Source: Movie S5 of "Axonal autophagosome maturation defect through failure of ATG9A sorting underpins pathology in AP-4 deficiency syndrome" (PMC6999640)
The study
The authors compare wild-type (WT) mice with mice lacking the epsilon subunit of AP-4 (ap4e1 knockout), an adaptor complex that sorts membrane proteins into vesicles and whose loss causes a childhood neurological disorder. They look at brain anatomy, protein sorting, autophagy and the shape of cultured neurons.

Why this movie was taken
It belongs to a set of long-term recordings of growing axons from WT and knockout neurons. This file is labelled "WT I", so it is read as the first WT example. Hippocampal neurons from E16 mouse embryos were transfected with GFP, which fills the cell and shows its outline, at day 3-4 in culture and imaged about 2 days later on an ImageXpress Micro XLS. Regions with growing axons were cropped out. The picture is a single panel in inverted greyscale, so the GFP signal appears dark on a pale background. Frames are 5 min apart; the printed clock runs from 0 to 45 min. No scale bar is visible in the frames seen.

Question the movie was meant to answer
How does the shape of a growing WT axon change over time, where along it, and how long does any local change last?

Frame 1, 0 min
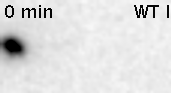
A hippocampal neuron extends its axon through the growth cone at its tip. Actin filaments push out thin filopodia and lamellipodia at the front, and adhesions to the substrate let the cone pull forward. Microtubules invade from behind and consolidate new shaft, while motors carry membrane and cargo down from the cell body. That supply matters here because in other work AP-4 exports the autophagy protein ATG9A from the trans-Golgi network, and knockout neurons have less of it in their axons (PMC5940238). This WT neuron has AP-4, so it gives a baseline: how much an axon normally swells and thins, where, and for how long. GFP fills the cytoplasm, so its signal reports local cell volume, not any organelle or AP-4 itself.

At the start, a compact, GFP-rich swelling, probably the growth cone, sits at the end of a process that enters from behind. The rounded outline suggests a cone holding much of its cytoplasm in a thick central domain. A streak of GFP barely above background reaches about one cone length ahead, probably a filopodium; nothing as thick as a shaft is detectable there. A longer recording of this same axon (Movie S3) shows that the tip had drawn back over the preceding hour, so the cone may be regathering to regrow. One frame alone cannot show whether it is advancing, paused or retracting.

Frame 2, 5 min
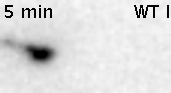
The axon is elongating: in 5 min its growth cone has moved forward by about its own length, laying a thin shaft across ground it had just occupied. This makes a paused or retracting tip unlikely for this interval. It also weakens the idea of a swelling travelling along an unseen axon, because the faint new shaft is detectable behind while nothing comparable shows ahead, though a still thinner process could be missed. The cone's dense centre passed a little to one side of the faint streak seen ahead at 0 min, which fits an exploring filopodium better than an existing axon guiding it.

Most of the cytoplasm travelled with the cone instead of staying in the shaft, so GFP drops steeply from cone to axon. The cone's rear now tapers into a neck, where the membrane is probably narrowing around bundled microtubules as actin-rich protrusions withdraw, the step called consolidation. Adhesion and actomyosin traction probably pull the cone forward. The new shaft is slightly uneven, with a weak thickening near the cone's former position, too faint to call a lasting swelling yet.

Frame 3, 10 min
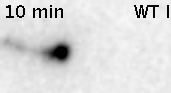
The growth cone keeps advancing and the axon lengthens behind it for a second interval, but at about half the previous pace: in 5 min its leading edge has moved forward by roughly half the length of its dense body. Its heading has turned slightly, so the new shaft bends where the cone was before. The older shaft has hardly shifted, which suggests that it is anchored to the substrate and that length is being added near the tip.

The cone has rounded up into a blunt-fronted mass with a tapering rear, and the ground it left holds only a thin, GFP-poor shaft. Cytoplasm is therefore still moving forward with the cone, probably as actomyosin contraction narrows the rear around microtubules. Its saturated core prevents any measure of volume change.

The weak thickening farther back is still there, in nearly the same place. It may be a small stationary varicosity lasting at least 5 min, but it remains close to background and far smaller than the cone.

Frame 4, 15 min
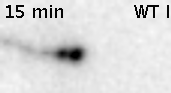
The growth cone keeps advancing, but it is now leaving part of its cytoplasm behind. The leading edge has moved on by a little less than the former width of the dense body, much as in the previous interval, while the single mass has divided into two GFP-rich lobes joined by a short, narrower bridge. The rear lobe lies almost where the whole cone sat at 10 min, and the front lobe occupies new ground.

The front has probably been pulled ahead by actin-based protrusion and new adhesions, while the rear stayed attached or had not yet been squeezed empty. The saturated core is smaller, consistent with the cone's volume being shared between lobes. Organelles held up at the cone's neck could also widen the rear lobe, but cytoplasmic GFP cannot show them. It may be a nascent varicosity or just a lagging cone rear.

Farther back, the small thickening is fainter and more drawn out, which weakens the case for a stable varicosity.

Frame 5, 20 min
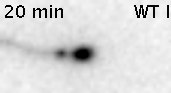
The growth cone has moved ahead of its lagging rear and taken most of the cytoplasm with it. Its leading edge advanced by somewhat under half the length of its dense body, about 30% less than in the last interval. Its saturated core enlarged while the rear lobe shrank and paled. This suggests that cytoplasm drained forward through the bridge, probably squeezed by actomyosin as the neck consolidated around microtubules, although supply from the shaft or a change in the cone's thickness could also contribute.

The rear lobe did not follow: it stayed almost in place, its centre slightly farther back, and a narrower neck with less GFP than either lobe now separates it from the cone. This favours a nascent varicosity over a mere lagging cone rear. It has been distinct for about 5 min while losing volume, so it may be transient. Adhesion or stalled organelles could be holding it open, but neither is visible.

The older thickening is now only a slight rise above the shaft, but it has not clearly gone, so this site may hold a little extra volume for at least 15 min.

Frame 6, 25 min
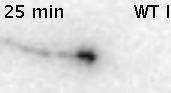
The growth cone has almost paused and is changing shape: its leading edge advanced only about a tenth of the dense body's length, a quarter of the previous step. The round, saturated mass has become an angular, wedge-like cone with its front skewed to one side, perhaps the start of a turn. Its dense core has narrowed and its peak GFP signal has dropped, while its faint outer outline is about as wide as before. Cytoplasm has probably drained from the core or the cone has flattened, but a spread lamella is not shown. The cone's summed GFP fell by roughly 30%, which flattening alone would not readily explain.

The rear lobe has collapsed into a faint, drawn-out rise, so as a rounded swelling it was distinct for only 5 to 10 min, though its site still holds slight extra volume. Farther back along the recent shaft, a short stretch has become more GFP-rich, separated from that remnant by a thin gap. Some cytoplasm may have slipped backward there, or cargo may be arriving from the cell body. The rest of the older shaft did not brighten, so a small focus or exposure change could also contribute to the paler cone.

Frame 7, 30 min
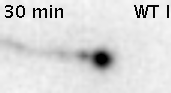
The growth cone has resumed fast advance and gathered into a round, compact body. Its leading edge moved forward by roughly two-thirds to three-quarters of the earlier wedge's length, several times the last step, so the slowdown was brief. It moved slightly toward the side where its front was skewed, which supports a modest turn.

The dense core is saturated again, and the stretch of recent shaft that was GFP-rich at 25 min has paled. Cytoplasm has probably been drawn or squeezed forward as actomyosin rounded up the cone; a thicker cone alone would also darken the GFP signal, and a focus or exposure change may add to it.

A small GFP-rich swelling now lies just behind the cone, within the ground it occupied at 25 min, joined to it by a narrow neck. This repeats the earlier pattern of an advancing cone leaving a little cytoplasm behind, perhaps where adhesion or organelles delay consolidation. The previous varicosity survives as a faint but separate rise at its original site, so most of its volume has gone while the place itself still stays slightly wider than the shaft around it.

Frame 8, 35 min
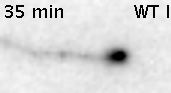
The growth cone keeps advancing quickly, its leading edge moving forward by about two-thirds of the length of its dense body, the same pace as in the last interval. The round body has stretched along the direction of travel into a teardrop with a blunt front and a tapering rear, as expected if the front is pulling on adhesions while the rear is still being consolidated into shaft. Its path has swung slightly back, so the deviation at 30 min looks like a brief wobble more than a sustained turn.

The swelling just behind the cone has lost most of its volume within 5 min, leaving a faint thickening in place. Its cytoplasm may have gone forward or spread along the shaft; the saturated core cannot tell us which.

The first varicosity's site now stands out more clearly than at 25 or 30 min. It has partly refilled, perhaps with passing cargo, so this place has held some extra volume, waxing and waning, for about 20 min. Fainter irregularities lie farther back near the bend in the shaft, giving it a weakly beaded look, but each is far smaller than the cone.

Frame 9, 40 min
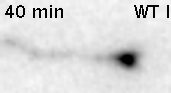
The growth cone is still advancing, but at roughly 60% of the last pace, and its front is spreading: the leading edge moved forward by a little under half the dense body's length. The teardrop has become a wedge with a broad front and a narrow rear, its saturated core bulging to one side. Faint GFP signal now reaches past both front corners, which uniform blur would not easily produce, so thin lamella is probably extending there. The core stays saturated, so unlike in the near-pause at 25 min the cone has not visibly emptied.

The cone's rear trails into a short stretch of shaft that holds more GFP than the axon behind it, with only a very slight narrowing between. Consolidation there is probably incomplete, but no rounded swelling has clearly separated.

Farther back, the thickening that stood out at 35 min has faded to the level of the shaft, and so has the remnant of the second swelling. The first site has therefore emptied between 20 and 30 min after it was left behind, without becoming a lasting varicosity.

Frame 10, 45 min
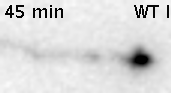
The growth cone speeds up again, its leading edge advancing by about 60% of the dense body's length. The wedge has become an oval along the direction of travel, with a short protrusion on one flank. That protrusion lies about where the faint signal at one front corner was at 40 min, so the lamella there probably stayed attached and gained cytoplasm as the cone's centre moved past. Its GFP shows volume, not actin; a new side filopodium is possible.

The stretch that trailed the cone at 40 min has thinned to the level of the older shaft or slightly below, and a small thickening now stands out just behind it. Cytoplasm left in that trailing stretch may have gathered there, slipping slightly backward, while the rest followed the cone; passing cargo is also possible. As this excerpt ends here, it gives the thickening no lifetime.

Over 45 min, this WT axon grew by about four cone lengths without visible retraction, though unevenly. Its earlier swellings were distinct for 5 to 10 min, and the faint rise left by the first stayed for about 20 min before it emptied.

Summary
A growing axon adds length near its growth cone: actin-based protrusion and adhesion probably pull the front ahead, while the rear narrows around microtubules into new shaft. GFP reports local cytoplasmic volume, so these steps are inferred from shape. The compact cone advanced fastest from 0 to 5 min, by about its own length, then at about half that pace to 10 min, leaving a thin, stationary shaft. At 15 min it split into two lobes; by 20 min the front lobe had enlarged while the rear lobe shrank in place. The cone almost paused at 25 min, becoming wedge-shaped and paler, then rounded up and sped ahead at 30 and 35 min, leaving a second swelling that had nearly emptied by 35 min. The first site refilled slightly at 35 min and was gone at 40 min, when the cone spread and slowed. At 45 min it had a side protrusion, and a new thickening lay behind it. The front advanced about four cone lengths in all without retracting, and the cone kept most of the GFP-filled cytoplasm.

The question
Mostly answered for this axon. The growth cone changed most, cycling between round, tapered and wedge-like shapes within 5 to 10 min. Shaft swellings were small, and the two clearest formed at the cone's rear. The first was a rounded lobe at 15 and 20 min and a faint, fluctuating rise until 35 min, so its site held extra volume for 20 to 30 min. The second appeared at 30 min, was faint at 35 min and gone at 40 min. The thickening at 45 min is gone 5 min later in Movie S3, the longer recording from which this excerpt is taken. Sampling every 5 min, blur, saturation and possible focus changes limit precision.

Comparison suggests what the baseline is for. In the two KO excerpts (Movies S7 and S8), a large swelling left behind by the cone stays GFP-rich to the end, for about 40 and at least 25 min. Both KO excerpts come from one KO axon (Movie S4), and the second WT excerpt (Movie S6) shows this same WT axon earlier. The visible comparison is therefore one axon of each genotype. Swellings along cultured KO hippocampal axons are also reported elsewhere (PMC5940238).

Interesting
First, this excerpt begins as the axon recovers. In Movie S3 the tip drew back for about an hour before it, and a GFP-rich swelling travelled along the shaft and merged with the tip 10 to 15 min before regrowth. Growth cone-like actin waves travel to neurite tips in other cultures, where cones draw back and then advance on their arrival (PMC5741660). Whether this pulse triggered regrowth is a guess, with low confidence; image actin together with GFP over many pulses.

Second, the near-pause at 25 min came with a narrower core and about 30% less summed GFP in the cone, and both recovered as it sped up. Cytoplasm may drain and return as traction changes, but the distant shaft also dimmed at 25 min, so focus or exposure may explain part of it. Confidence is low; a second, constant label and unsaturated imaging every few seconds would test it.

Third, the first swelling emptied, partly refilled at the same place and then vanished. A site that refills suggests a local hold, such as adhesion or retained organelles, more than a random bulge. Confidence is low; image adhesion, microtubule and organelle markers together. If AP-4 loss stops such sites from emptying, organelles should stay in them in KO axons and leave them in WT.

